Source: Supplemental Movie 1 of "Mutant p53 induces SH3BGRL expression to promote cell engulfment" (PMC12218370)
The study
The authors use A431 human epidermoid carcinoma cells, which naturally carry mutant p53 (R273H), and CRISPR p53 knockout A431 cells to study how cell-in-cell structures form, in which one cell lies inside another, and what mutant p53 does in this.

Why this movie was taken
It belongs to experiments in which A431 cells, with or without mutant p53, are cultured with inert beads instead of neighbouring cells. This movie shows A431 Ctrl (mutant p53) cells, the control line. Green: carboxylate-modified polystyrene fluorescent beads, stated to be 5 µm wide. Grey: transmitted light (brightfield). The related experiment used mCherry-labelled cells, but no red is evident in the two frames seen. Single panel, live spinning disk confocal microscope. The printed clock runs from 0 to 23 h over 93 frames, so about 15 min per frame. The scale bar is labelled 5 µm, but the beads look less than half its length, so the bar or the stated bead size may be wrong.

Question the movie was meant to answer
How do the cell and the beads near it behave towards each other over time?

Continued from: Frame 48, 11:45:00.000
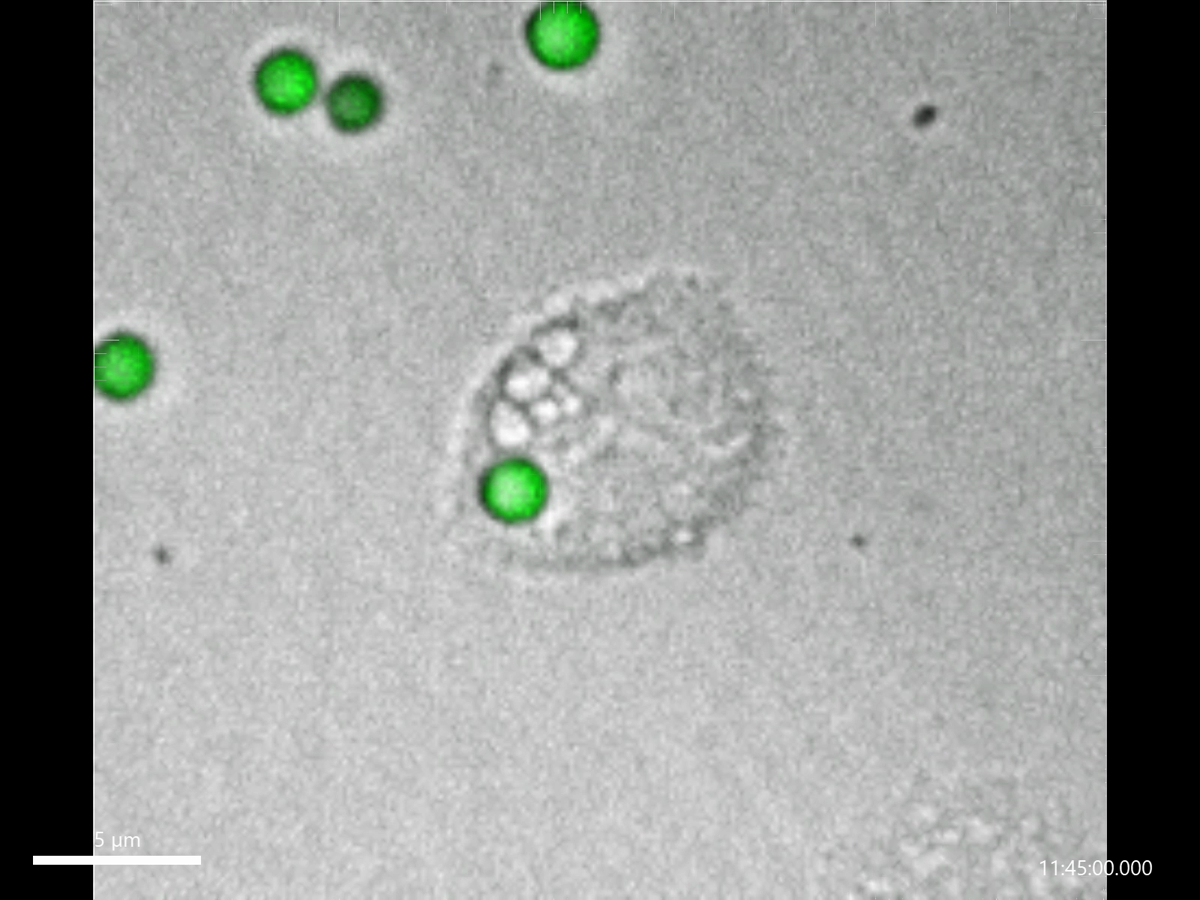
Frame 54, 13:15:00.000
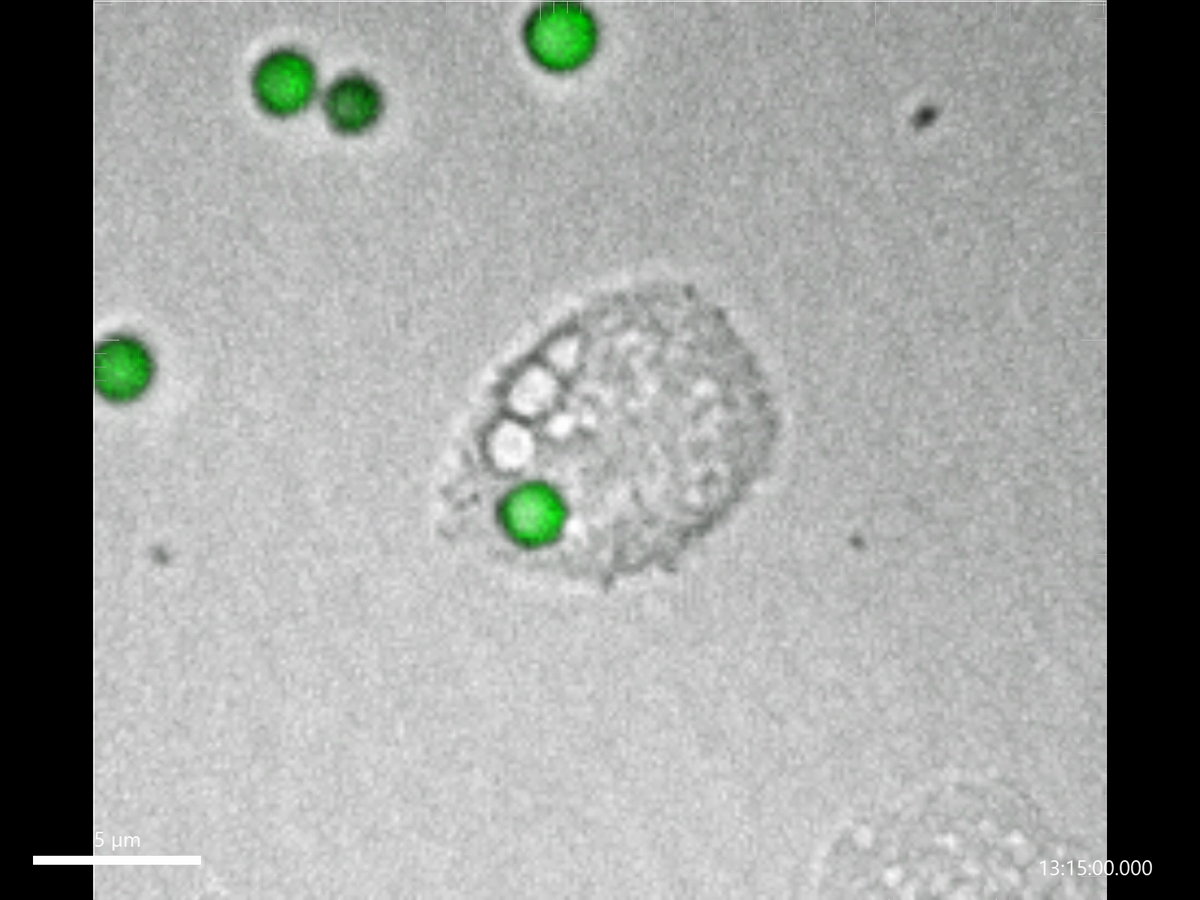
The cell shifts the bead and its adjoining vacuoles together, suggesting that they are mechanically linked. The bead slides just under half its diameter along and slightly inward from the margin, in small steps with pauses and a minor reversal. The nearest vacuole follows by about a quarter of a bead diameter, while the distant beads barely move. A shared cytoplasmic or cortical actin network probably carries both. This makes an internal bead more plausible, but cortical flow could also drag a surface-bound bead.

The vacuoles keep growing slowly. The two largest widen by about a tenth of a bead diameter, to roughly two-thirds of a bead width, and the nearest becomes rounder, consistent with internal pressure. The middle one grows mainly in the first half hour, whereas the bead travels mostly after that, so swelling alone does not explain the bead's movement. The neighbouring cell also shows many bright vesicles with no bead visible in its imaged part, so vacuolation may reflect general endocytosis or stress rather than bead uptake.

A thin, ruffled extension still reaches beyond the bead, so its actin-rich edge probably remains active without carrying the cell away.

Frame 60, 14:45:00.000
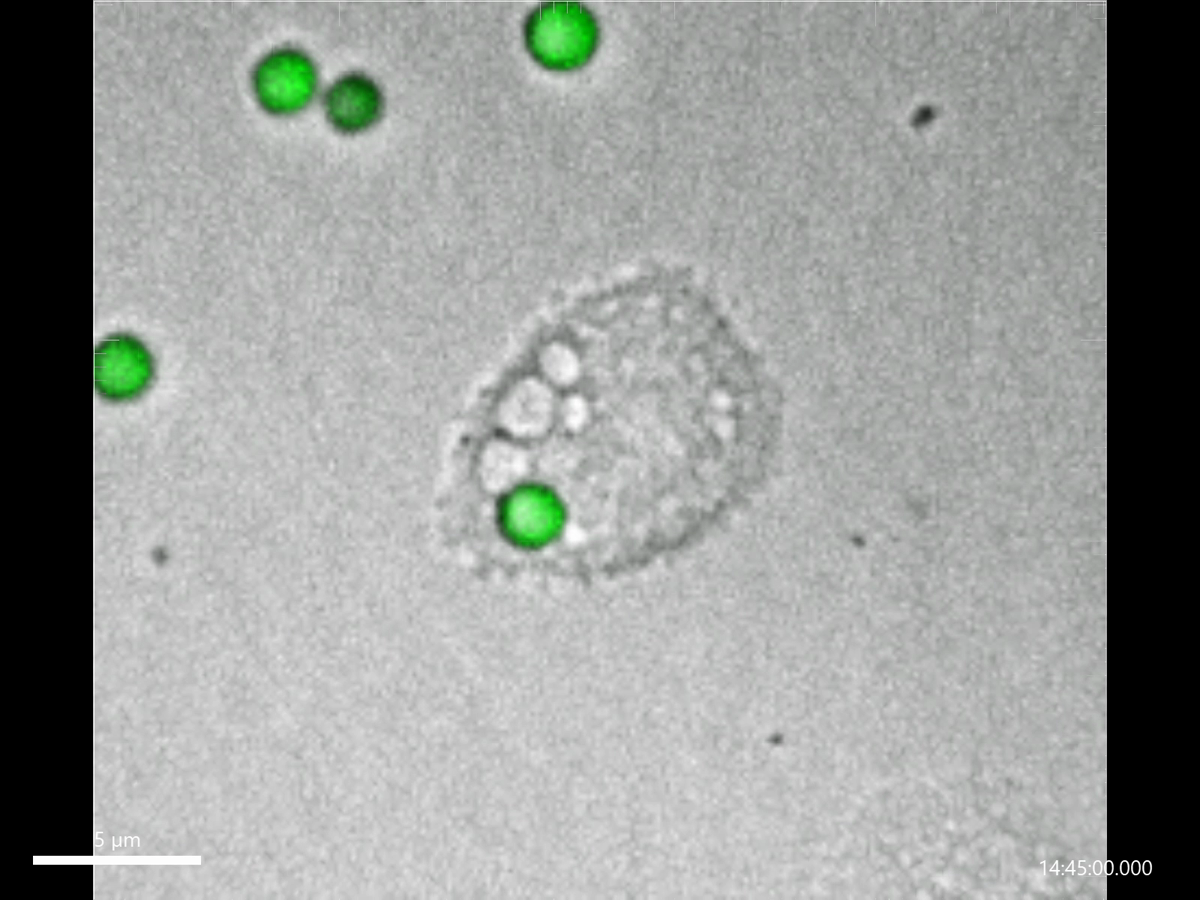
The cell holds the bead nearly still in the longer run while its vacuoles press up against it and swell further. Over 90 minutes the bead wobbles by about a fifth of its diameter and returns to where it began. The gap to the nearest vacuole closes in the first half hour, when the bead swings back toward it; from 13:45 the two outlines touch or slightly overlap and stay together. The vacuole itself drifts about a third of a bead diameter toward the bead side over the whole interval, and the middle vacuole follows. Bead and vacuole can thus move separately over short distances, so any mechanical link is loose; cytoplasmic flow, crowding or cytoskeletal transport could bring them together.

The middle vacuole grows from about 0.7 to 0.85 of a bead width, so filling or fusion with smaller vesicles probably continues. The large vacuoles stay separate, and their varying brightness is probably partly focus. Contact with the bead outline could be an early meeting of endocytic compartments, or simply overlap at different heights; no fusion is visible.

The ragged extension beyond the bead becomes a fuller, more continuous margin, probably through actin-driven spreading. This surrounds the bead more completely in projection, but does not prove that membrane encloses it.

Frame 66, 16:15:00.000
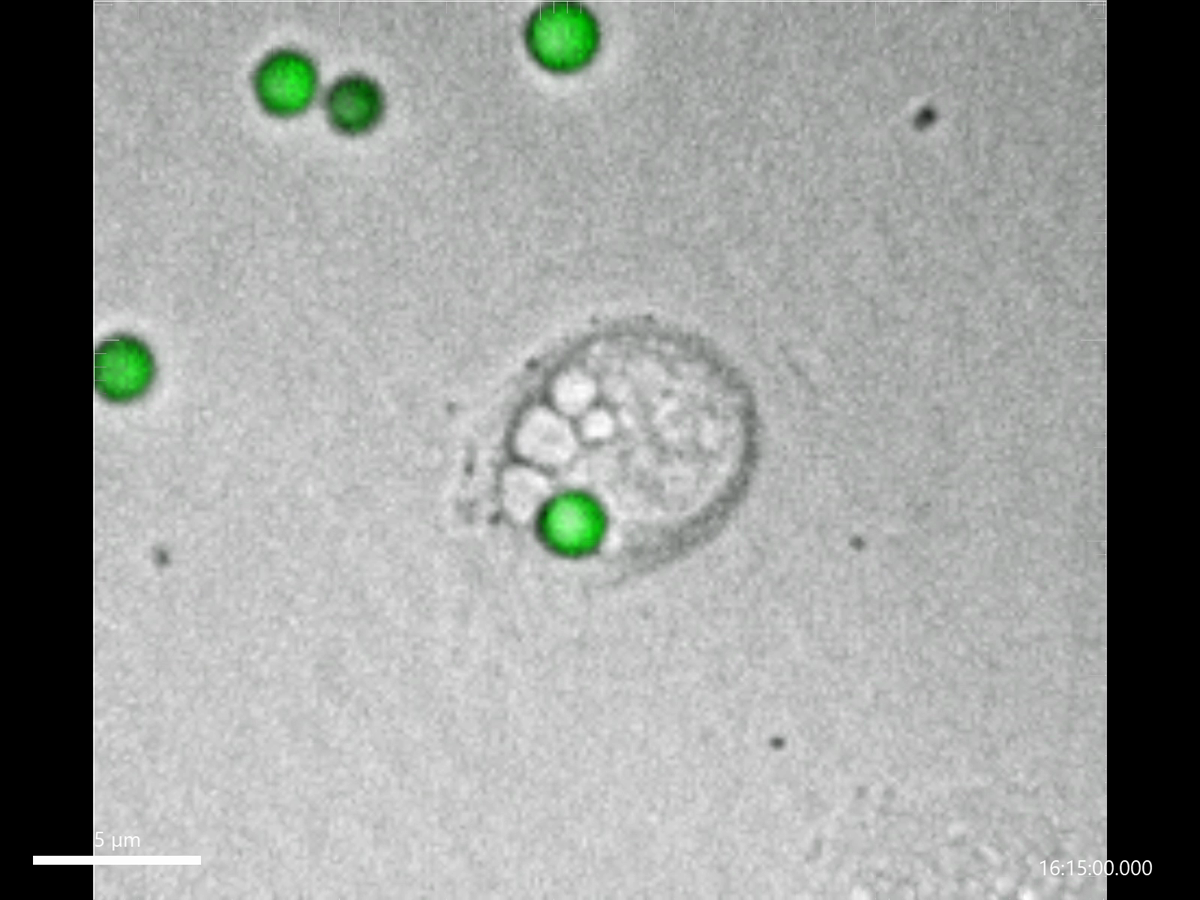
The cell abruptly contracts and rounds up, pulling in most of the spread margin that had surrounded the bead. It stays broad for the first hour; by 16:00 its edge is ragged and shedding or leaving specks, and 15 minutes later the body is a smooth oval with a dark rim, covering about a quarter less area than at 15:45. The specks and faint strands outside it fit retraction fibres or membrane remnants. Distant beads look unchanged, so focus alone is unlikely. Cortical actomyosin contraction and loss of adhesion probably drive this; mitotic rounding or stress could be the trigger, but no chromosomes or death-like blebbing are resolved.

The bead and vacuoles move inward with the body, the bead by about 0.6 of its diameter, mostly in the last step, so the bead is firmly held. Yet its outer side now lies at the rounded edge, with little cell visible beyond it, so the earlier enclosing margin was partly thin, reversible spreading. Deep enclosure remains unproven. The vacuoles stay separate and pack more tightly.

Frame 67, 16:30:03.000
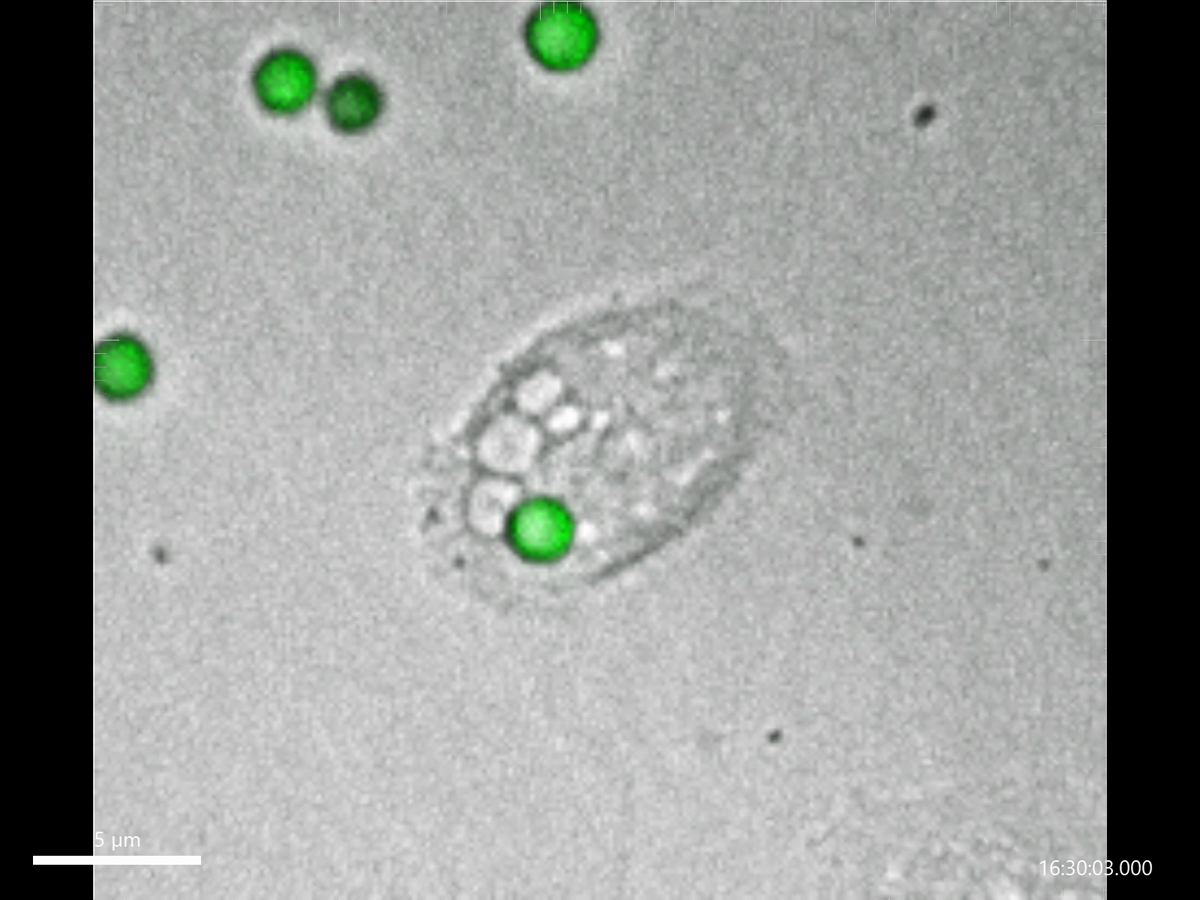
The cell reverses its contraction and spreads again within 15 minutes. Its smooth, dark-rimmed oval becomes a longer, flatter body with thin, faint margins at both ends, while distant beads stay put. Actin-driven protrusion and renewed adhesion, perhaps along the retraction fibres left behind, probably drive this as cortical tension falls. So quick a recovery, without visible division, makes mitotic rounding unlikely and favours a transient actomyosin contraction; it also argues against the onset of death.

The bead and the four prominent vacuoles move outward together by about half a bead diameter, roughly undoing their earlier inward shift and largely keeping their spacing. They behave as one unit, strengthening the case for a shared cytoplasmic or cortical actin network. A faint strip of cell again extends beyond the bead, showing that this margin is readily withdrawn and rebuilt. Retention through both phases shows a firm hold, but a bead bound to the cortex would also follow. The vacuoles remain separate, with no fusion to a bead compartment visible.

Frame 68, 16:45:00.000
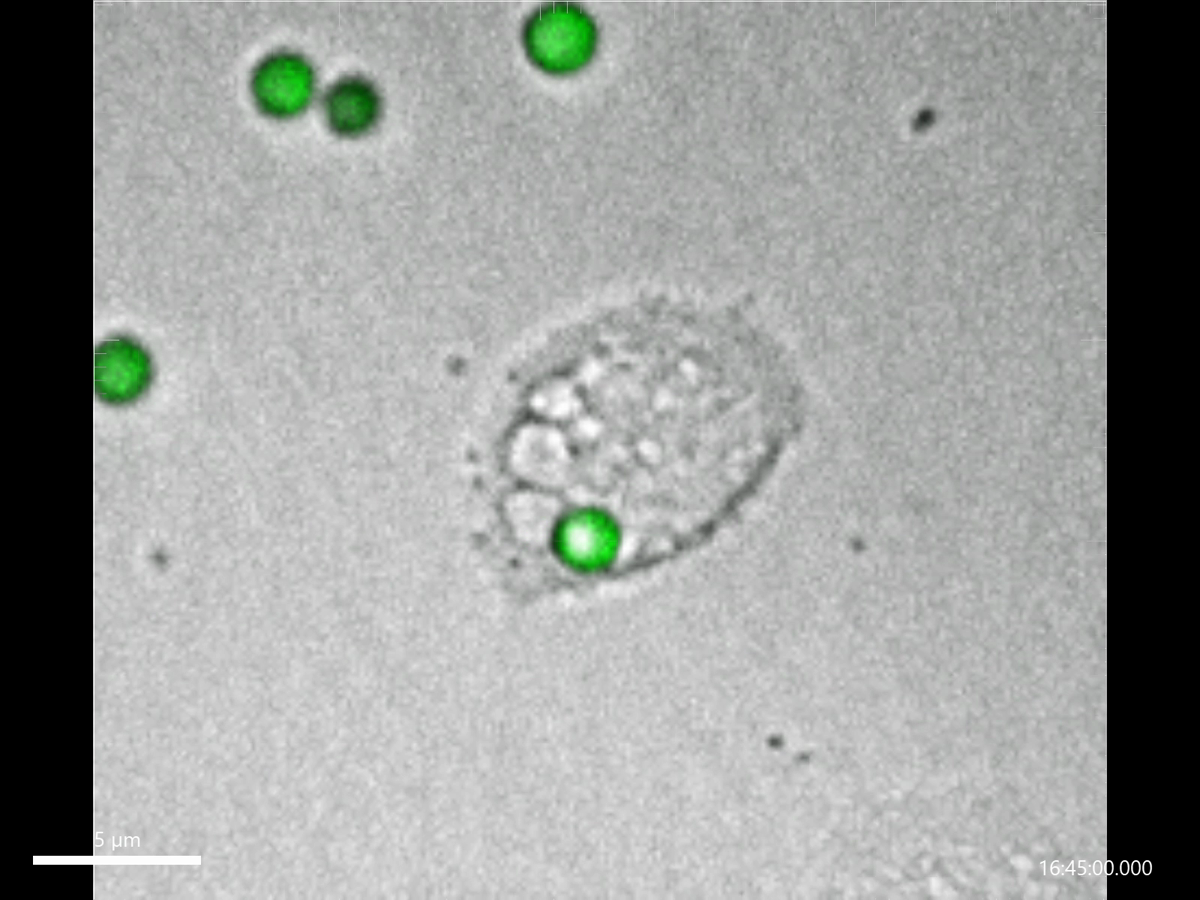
The cell shifts its body sideways. It withdraws the margin on the vacuole side and extends the opposite side, each by roughly half a bead diameter, while distant beads barely move. Actomyosin contraction at the retracting side, with actin-driven protrusion opposite, would explain this small crawl-like step. The small specks beside the withdrawn margin fit retraction fibres or membrane remnants.

The bead and vacuoles travel with the body, but unequally. The bead moves about 0.7 of its diameter, the adjoining vacuole slightly less, and the farthest prominent vacuole only about a third. This gradient fits shear or rotation of a deformable cytoplasm or cortex rather than movement as one rigid unit.

The bead now lies close to a sharp, dark rim, with little cell beyond it on that side, so it has moved along the periphery rather than deep into the cell. Its centre brightens sharply while the distant beads do not change, so a shift of the whole field's focus is not the cause; the bead was probably lifted or left with less cytoplasm around it as the cell contracted. Retention is clear, but full enclosure by membrane is not, and the vacuoles remain separate.

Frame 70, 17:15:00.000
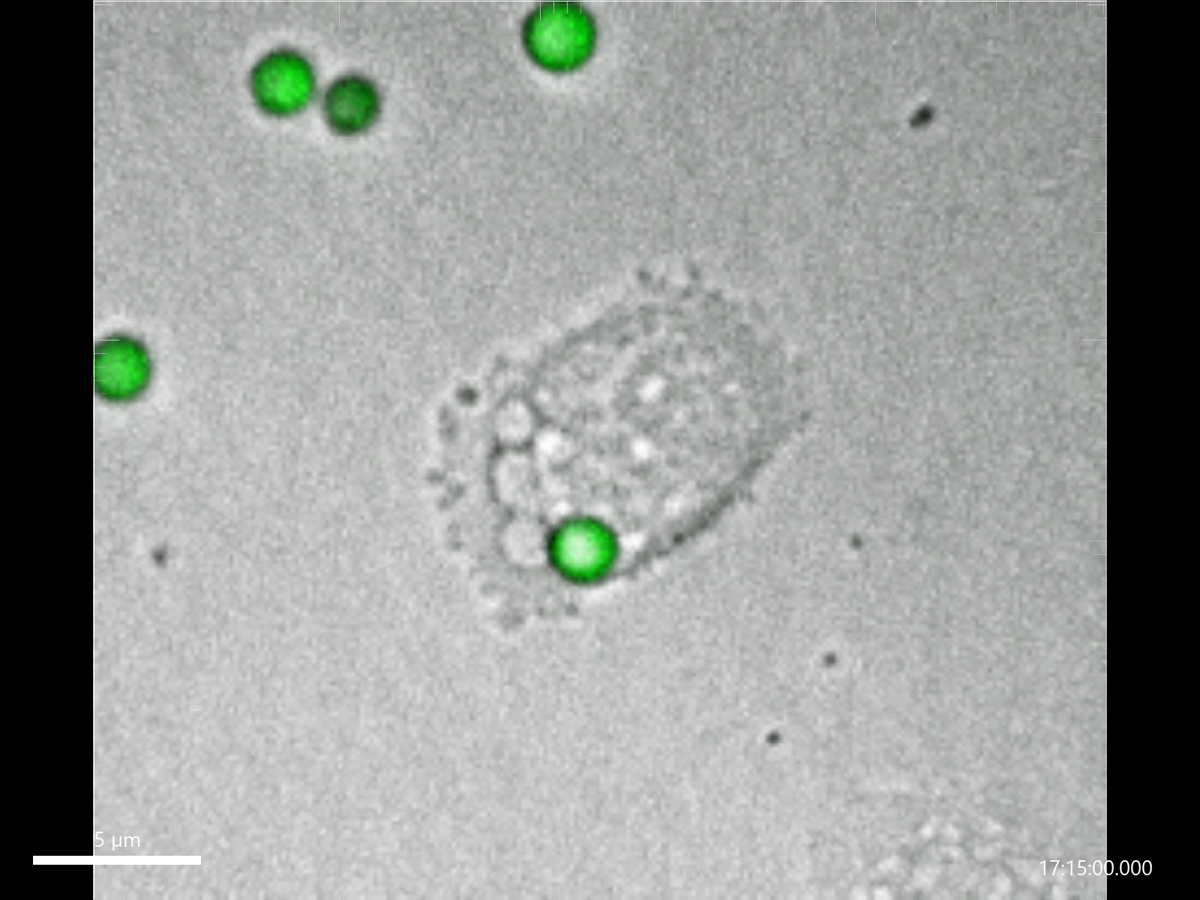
The cell rebuilds the margin it had just withdrawn. It stays compact for the first 15 minutes, with a dark rim close against the vacuoles. By 17:15 a thin, ruffled sheet reaches nearly a bead diameter beyond them, probably driven by renewed actin polymerisation and adhesion as local contraction eases. The opposite side barely withdraws, so this is mainly respreading rather than a continued crawl.

The vacuoles move back outward, the farthest prominent one by roughly two-thirds of a bead diameter and the one touching the bead by about a third. The bead shifts least, moving slightly inward and then outward, for a small net change. This partly reverses the earlier gradient, supporting reversible deformation of a soft cytoplasm or cortex around a firmly held bead.

The new sheet flanks the bead, but the bead's outer side still meets the taut rim, so full enclosure remains unproven. The vacuoles look rounder and stay separate. Some isolated specks outside the cell relocate between frames and are probably floating debris, not the retraction remnants I suggested.

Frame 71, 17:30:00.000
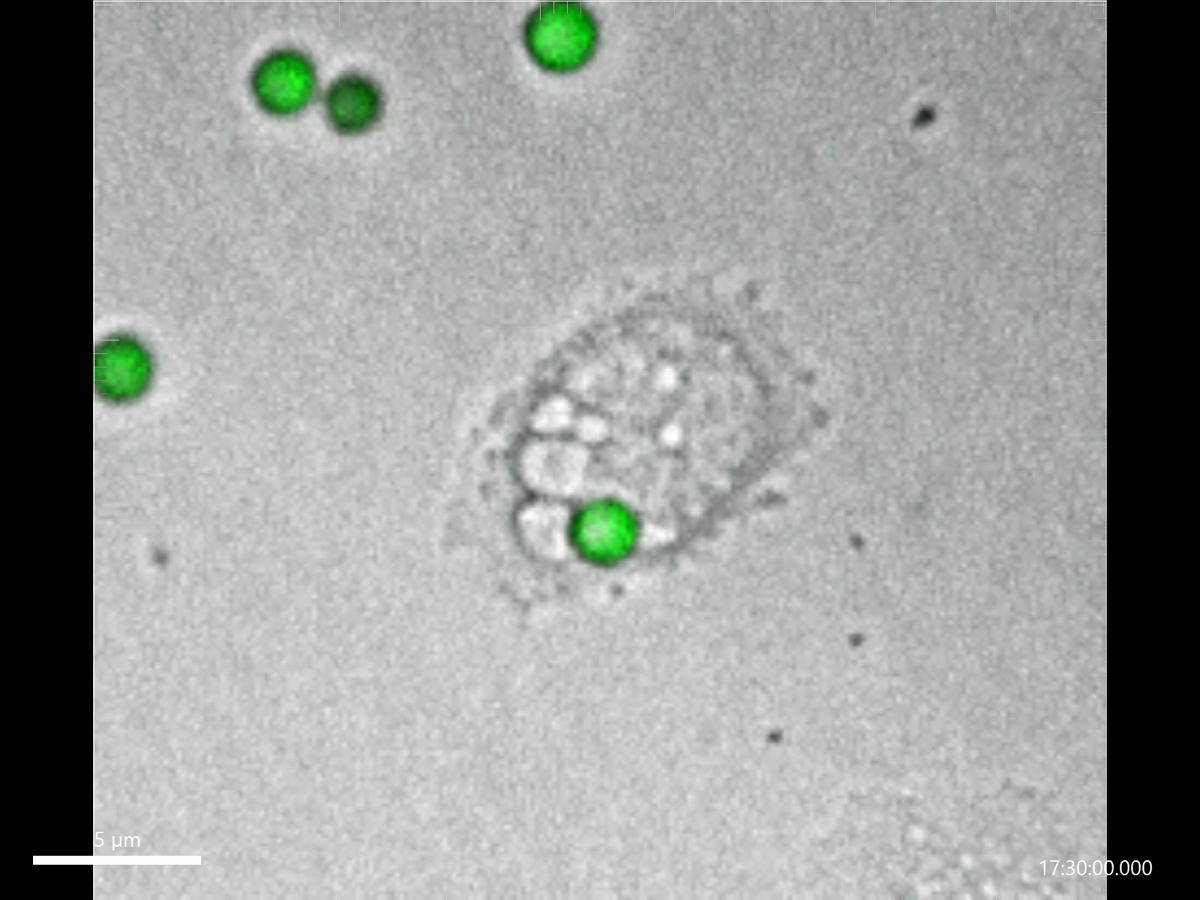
The cell draws its thick body inward again but keeps more of its thin skirt than in the full rounding at 16:15. A dark rim tightens around the vacuole side and far end, while ragged, faint margin remains outside much of it. Cortical actomyosin contraction with partly retained adhesion would explain this, making repeated contraction and respreading likelier than a single stress episode.

The bead moves inward by about 0.4 of its diameter, as does the adjoining vacuole, while the farther vacuoles move just over half; distant beads barely shift. The vacuole side again deforms most around a firmly held bead.

The two vacuoles nearest the bead look larger, one now almost bead-sized. The four prominent vacuoles remain separate, so they have not merged with each other. A small bright spot between them and the bead is no longer distinct; it may have fused or left focus. Swelling, flattening or focus could contribute. The bead's outer side still lies about level with the rim, leaving enclosure unproven.

